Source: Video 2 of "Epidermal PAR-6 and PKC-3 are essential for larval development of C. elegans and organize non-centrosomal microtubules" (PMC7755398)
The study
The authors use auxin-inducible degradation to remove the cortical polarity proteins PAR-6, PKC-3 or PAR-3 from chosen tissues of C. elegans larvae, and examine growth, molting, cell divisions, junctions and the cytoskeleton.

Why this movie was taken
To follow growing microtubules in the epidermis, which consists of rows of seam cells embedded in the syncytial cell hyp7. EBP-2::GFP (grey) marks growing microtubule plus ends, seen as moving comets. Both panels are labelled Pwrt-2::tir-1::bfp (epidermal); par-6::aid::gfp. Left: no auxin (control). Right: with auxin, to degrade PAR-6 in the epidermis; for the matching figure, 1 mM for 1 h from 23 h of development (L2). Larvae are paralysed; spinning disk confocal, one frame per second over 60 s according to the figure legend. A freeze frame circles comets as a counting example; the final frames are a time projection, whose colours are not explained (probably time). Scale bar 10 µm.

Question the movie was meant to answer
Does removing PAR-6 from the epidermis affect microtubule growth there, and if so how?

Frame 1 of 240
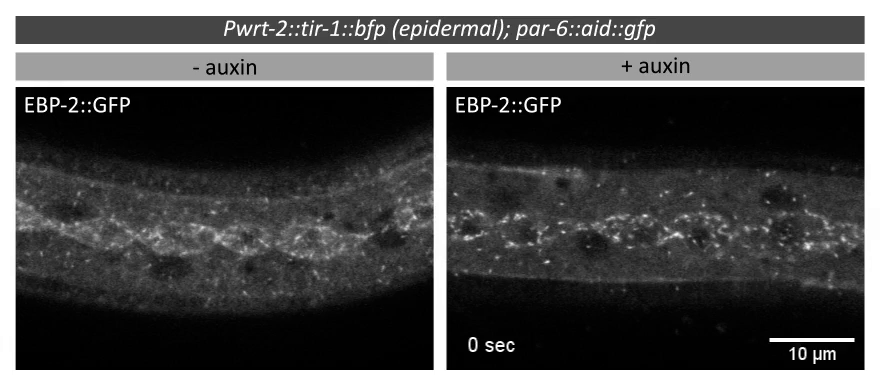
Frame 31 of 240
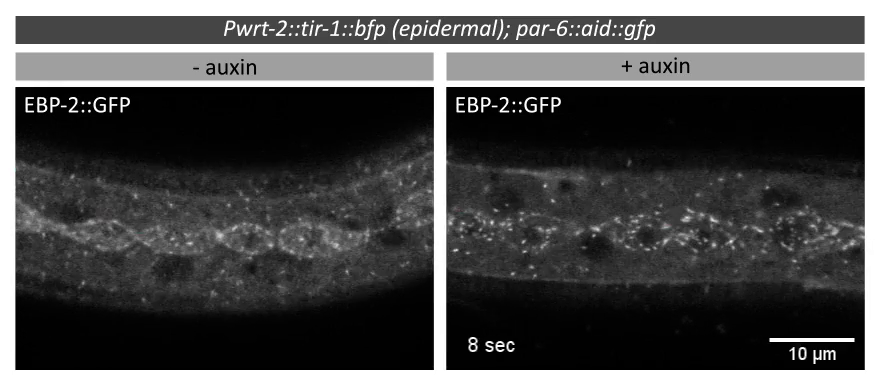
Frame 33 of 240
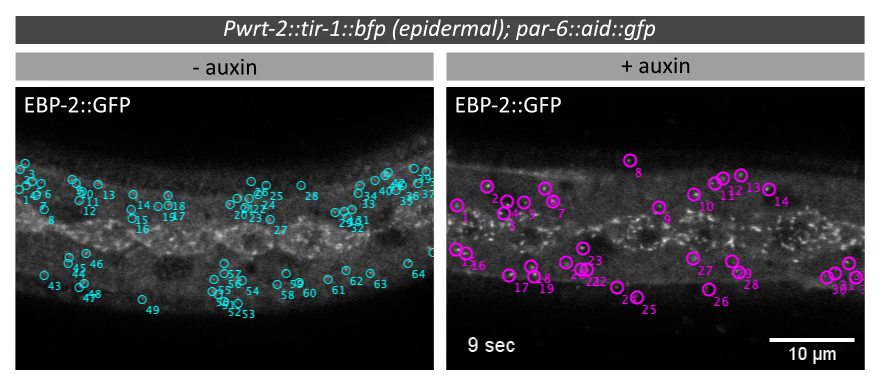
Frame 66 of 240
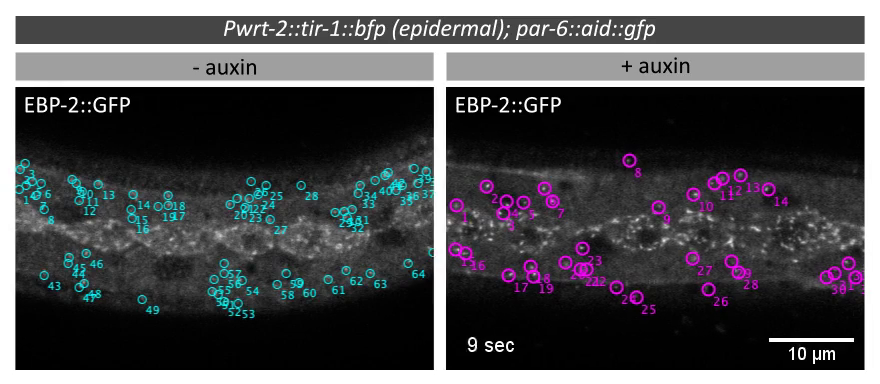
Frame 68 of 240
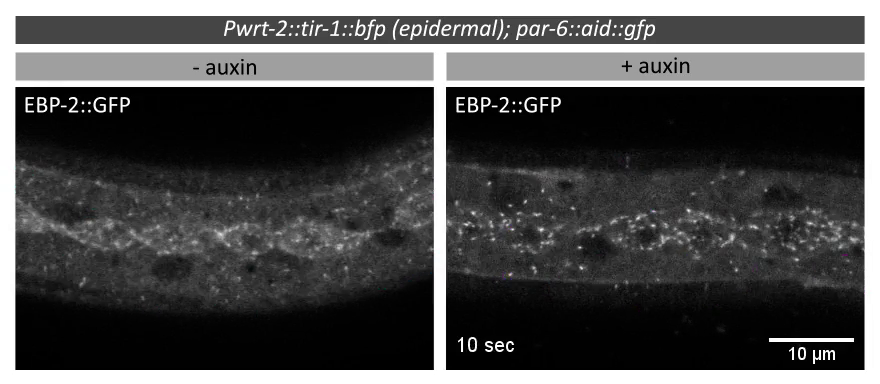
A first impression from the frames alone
Fewer growing microtubule ends in hyp7 after PAR-6 depletion, with growth speed and run length nearly unchanged. Seen: at the 9 s freeze about 65 comets are circled in control hyp7 and about 33 in treated hyp7. Comets followed up to about 18 s also run lower in the treated larva, while speeds (about 0.22 and 0.21 µm/s) and run lengths stay close. Established: EBP-2 marks only growing ends. Inference: PAR-6 supports the number of growing ends, by starting, anchoring or rescuing microtubules, and not the growth reaction itself. An effect visible after about 1 h of auxin would favour a fairly direct role over a result of failed development or molting.

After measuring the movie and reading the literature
Fewer growing microtubule tips after PAR-6 loss
Removing the polarity protein PAR-6 from worm skin leaves fewer microtubules growing around the body, which the source paper already counts and plots; in this one pair of larvae (one per condition) the loss is of circumferential growth, the total falls only slightly, and growth speed and run length look the same.

The epidermal syncytium hyp7 carries circumferential microtubules whose growing ends appear as EBP-2 comets. The first reader saw about half as many circled comets after PAR-6 removal, with unchanged speed and run length. The circles are there: 66 by hand reading in the control and 32 by template in the treated larva, or 11.6 and 6.4 per 100 µm2 of hyp7 in focus.

An independent count is less dramatic. Tracking over 36 clean frames gives a fall of only 14-17%, and this is not uniform: it reverses on the lower side at some thresholds, in the middle third of the time, and at high thresholds. Comets in the treated larva are brighter and sharper and the control larva is curved, so the pair is not well matched. What does fall is circumferential growth: 46 of 90 tracks in the control are steeper than 60 degrees to the body axis, 15 of 56 in the treated larva. Per area that is -58%, and -43 to -49% with a looser cut at five thresholds; lengthwise tracks do not fall. Speed is 0.199 against 0.201 µm/s and run length is similar. Seam cells show no drop. This is one larva per condition.

The source paper reports the finding: comet density -56% in 12 animals each, perpendicular growth 54% to 24%, and the argument that an effect at 1 h is unlikely to follow from growth or molting defects. It ties this to reduced NOCA-1, GIP-1 and PTRN-1, measured after 6 h, so minus-end loss at 1 h is inferred. Wang and colleagues had found the same phenotype in noca-1 mutants. The reader's mechanism is therefore largely the authors' own, and this movie cannot test it.

The reader's other clause, that the growth reaction is spared, disagrees with the paper, which reports growth 14% slower in hyp7 and 16% slower in the seam. This pair does not show it. The paper's tracking allowed 1.5 µm links, and in my simulation such links make dense comets look faster: a fall from 15 to 6 per 100 µm2 alone gives about 13%. This is a possible bias, not a demonstrated one: the movie gave inconsistent results with that linking, the seam slowing is not explained, and noca-1 slowing was seen elsewhere.

Verdict: a real effect, already published and plotted; the circled frame shows a larger total difference than tracking finds in this pair. Low interest.

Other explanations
1. Counting, focus and tilt. For: manual unblinded circles give 45% where tracking gives 14-17%; the control larva is curved and uneven between sides; treated comets are sharper and brighter; the lower side shows no total drop. Against: planted spots recovered alike; the steep-track fall holds at five thresholds; Figure 5F repeats over 12 and 12 animals. Explains much of the circled total in this pair; as the whole explanation of the published effect 0.07.
2. Auxin, TIR1 or stage effect without PAR-6 loss. For: no auxin-only EBP-2 panel in Figure 5; text read as passages only. Against: noca-1 mutants give the same drop and PAR-6 loss in noca-1 adds no more. Not testable here. 0.05.
3. Growth or molting arrest acting second-hand. Against: effect at 1 h, and noca-1 has the microtubule defect without the developmental ones (paper's argument). 0.05.
4. Turning of growth from circumferential to lengthwise, total little changed. For: this is what the automatic data of this pair show. Against: Figure 5F total density. As the sole explanation 0.15; as a component very likely, and the paper plots it (5H).
5. Channel content: the label says par-6::aid::gfp in the same green channel as EBP-2::GFP, whereas the key resources table lists EBP-2 strain BOX487 with par-6::mCherry. Loss of static PAR-6::GFP would change background, not moving comets; the temporal median was subtracted. 0.02.

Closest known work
Nearest: PMC7755398 (source, opened), the same experiment and conclusion; differs from the reader only in reporting slightly slower growth. Nothing in the main claim is left as new.
PMC4608005 (Wang 2015, opened): noca-1 loss in larval epidermis lowers EB1 comets about threefold and growth rate about 20%; same phenotype class, other gene.
PMC5053806 (Chuang 2016, opened): adult wild-type EBP-2 density, speed 0.26-0.35 µm/s, equal growth toward and away from the lateral ridge; no PAR depletion in the passages read.
PMC7043892 (Taffoni 2020, opened): adult EB1 speed 0.26 µm/s, lengthwise preference in lateral epidermis; wounding.
PMC8570498 (LET-413, opened; matches were only reference-list entries).
PMC6514414 (embryonic epidermal microtubules; abstract only, not opened).

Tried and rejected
Automatic circle finding in the control failed (3 found), so centres were hand-read and checked by overlay. Plain spot counts at one threshold were rejected as the main measure because brightness differs between panels. Brighter treated comets as a sign of a shared EBP-2 pool, and more seam comets after auxin: not claimed, since focus and display scaling may differ between two single larvae. Loss of seamward growth after auxin: not supported (p = 0.11). My absolute speed (0.20 µm/s) is below the paper's Figure 5G values (by eye about 0.33 and 0.28); the tracker reads synthetic speeds correctly and Video 3 gives 0.31-0.37 with the same type of tracker, so linking choice, larva or movie timing could explain it; unresolved.

